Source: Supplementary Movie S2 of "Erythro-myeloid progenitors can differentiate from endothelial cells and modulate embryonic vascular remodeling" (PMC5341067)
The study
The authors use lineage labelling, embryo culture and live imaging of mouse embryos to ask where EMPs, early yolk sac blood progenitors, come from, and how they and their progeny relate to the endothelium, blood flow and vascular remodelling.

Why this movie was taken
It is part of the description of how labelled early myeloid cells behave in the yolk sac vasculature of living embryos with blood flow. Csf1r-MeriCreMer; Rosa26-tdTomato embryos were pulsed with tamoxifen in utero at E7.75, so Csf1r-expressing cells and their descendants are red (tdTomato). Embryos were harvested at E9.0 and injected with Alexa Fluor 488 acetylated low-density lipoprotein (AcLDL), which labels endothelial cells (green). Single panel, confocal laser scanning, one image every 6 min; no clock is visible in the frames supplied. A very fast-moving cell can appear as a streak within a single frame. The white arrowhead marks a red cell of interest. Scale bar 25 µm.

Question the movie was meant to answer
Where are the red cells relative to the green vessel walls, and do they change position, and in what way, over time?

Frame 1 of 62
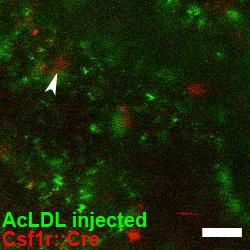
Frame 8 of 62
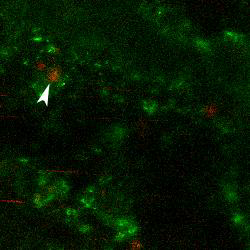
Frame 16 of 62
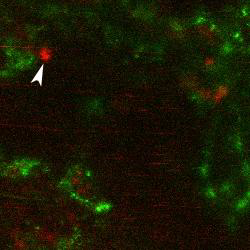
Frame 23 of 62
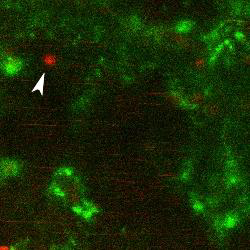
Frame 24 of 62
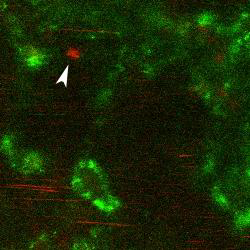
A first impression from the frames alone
The arrowed cell separates from a small chain of labelled cells in the wall. Seen: in frames 6-14 two or three tdTomato bodies form a short row along the AcLDL-positive tissue, clearest in frames 13 and 14. The arrowed body at the lumen end brightens, rounds up and loses AcLDL overlap by frame 16, while others stay behind. Labelled signal is still at this patch in frames 18, 27-37 and 57-62. Inference: this could be release of one member of a small local, perhaps clonal, cluster from the wall, as in budding from hemogenic endothelium, or exit of a myeloid cell from the tissue into the vessel. Focus changes over the same frames, so emergence is not proved.

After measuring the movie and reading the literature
Labelled cell beside small neighbours, later moves off
In one movie of a mouse yolk sac, one labelled early blood cell begins beside one or two other labelled bodies and later moves well away along the vessel, as the paper reports, but its apparent release from those neighbours is no larger than the shifts seen between ordinary tissue landmarks while the focus was changing.

The test that mattered most came out against the finding. The arrowed cell and its nearest labelled neighbour move apart by 10 µm over frames 5-15. But in the same frames 4 of 13 strictly tracked pairs of vessel-lining landmarks changed spacing by as much, 1 of them growing, and 18 of 35 loosely tracked pairs changed by 10 µm or more. The separation therefore cannot be told from a moving focal plane and deforming tissue. A z-stack would be needed and does not exist.

What is seen: the cell does not start alone. One labelled neighbour is present in all 11 frames from 5 to 15, and a second is clear in 13-15. Such a group has a 2-5% chance under uniform scatter, a figure computed after noticing it and blind to tissue layout. In frames 7-15 the neighbours look smaller and dimmer, yet in frames 2-5 the first one matched the arrowed cell, so size depends on the plane.

The brightening and loss of green are not evidence of emergence. Two other labelled bodies, followed through drift, fade almost to background as this cell brightens. Its green contrast drops and then partly returns. Red signal in the patch is not raised above other green tissue until frame 20, so partners staying behind is not established by measurement, although a red smear is visible by eye at frame 18.

One thing survives. Between frames 20 and 29 the cell moves 15 µm further from the patch, and none of 14 landmark pairs changes that much. Later movement along the vessel is real for this one cell. The paper reports it: first perivascular, then in the circulation at low speed. The neighbours are visible in Fig. 6 but not mentioned.

The authors' account remains the best single explanation, at about 45%. Close behind is a cell that was luminal already and came into focus, about 35%. Release of one sister from a cluster is about 5%: kinship cannot be tested with one colour, and no flat stage is seen, though the first frames are too blurred to exclude one. Neither of the other 2 movies shows release from a row. S1 has one pair that divides and loses a member, already reported.

Outside the paper, pre-macrophages entering yolk sac vessels have been imaged, with clonality of labelled groups left open. What remains new is a detail, unremarked neighbours beside one cell, and not a process.

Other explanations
1. C was already luminal or on another layer and came into focus; only the later movement is real. About 35%. For: two drift-followed bodies fade as C brightens; 4 of 13 strict and 18 of 35 loose landmark pairs change by about as much as A-C; C and A share the frame 10-11 jump. Against: only 1 of 13 strict pairs grew that much, so some real separation is not excluded.
2. A and B are fragments, processes or slices of one cell, not members of a group. About 10%. For: small in frames 7-15; isolated red bodies of mostly 4-6 µm in S3 at the edge of a spread labelled cell. Against: A resembled C in brightness in frames 2-5, so smallness may be focus.
3. Budding of one sister from a hemogenic cluster. About 5%. For: close neighbours, 1 S1 cell that rounds up and buds. Against: no flat stage seen, though frames 1-4 are too blurred to exclude it. Sisterhood untestable with one colour.
4. Division of C in frames 11-13. About 2%: B has about one sixth of C's signal, but may be partly out of plane.
Remaining about 3%: other causes.

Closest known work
Nearest: PMC5341067 (opened, the source): same cell, same reported exit; it does not discuss the neighbours. S1 there: one of a divided pair released.
PMC5758709 (passages opened): intravital imaging of pre-macrophages entering yolk sac vessels, slow rolling and re-adherence; labelled groups of about 20 cells at E12.5, with clonality said to need multicolour reporters. Same: entry and grouping. Differs: later groups, other reporter; no release of one cell from a row in the passages read.
PMC8205888 (review, passages opened): yolk sac progenitors bud as clusters of round cells; a general statement.
PMC6172468 (passages opened): clusters counted in the aorta, not yolk sac release. PMC12821522 (passages opened): markers of flat and round E8.5 yolk sac cells. PMC6062755: only a reference-list hit, no use.
Left as new: unremarked neighbours beside one cell; no new process shown.

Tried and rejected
Withdrawn from my first draft: that relative A-C distance is immune to artefact (checks show otherwise); that C moved 9 µm at frames 10-11 (A jumps too); that C paused for 40 min in tissue coordinates (x steady at 70-73 px but y drifts from 72 to 60); that small neighbours argue strongly against a cell cluster (A matched C in frames 2-5). Phase correlation failed on a library argument. Strict landmark tracking kept only 11 of 48 landmarks for frames 5-15 and 11 of 48 for 20-29; pairs share landmarks, so counts are not independent. Landmark tracking may itself slip, which inflates the scatter. Green-patch edge distance in frames 5-15 is unstable. Saturation rejected (at most 2 pixels). S3 areas of the large cell are merged and unused.

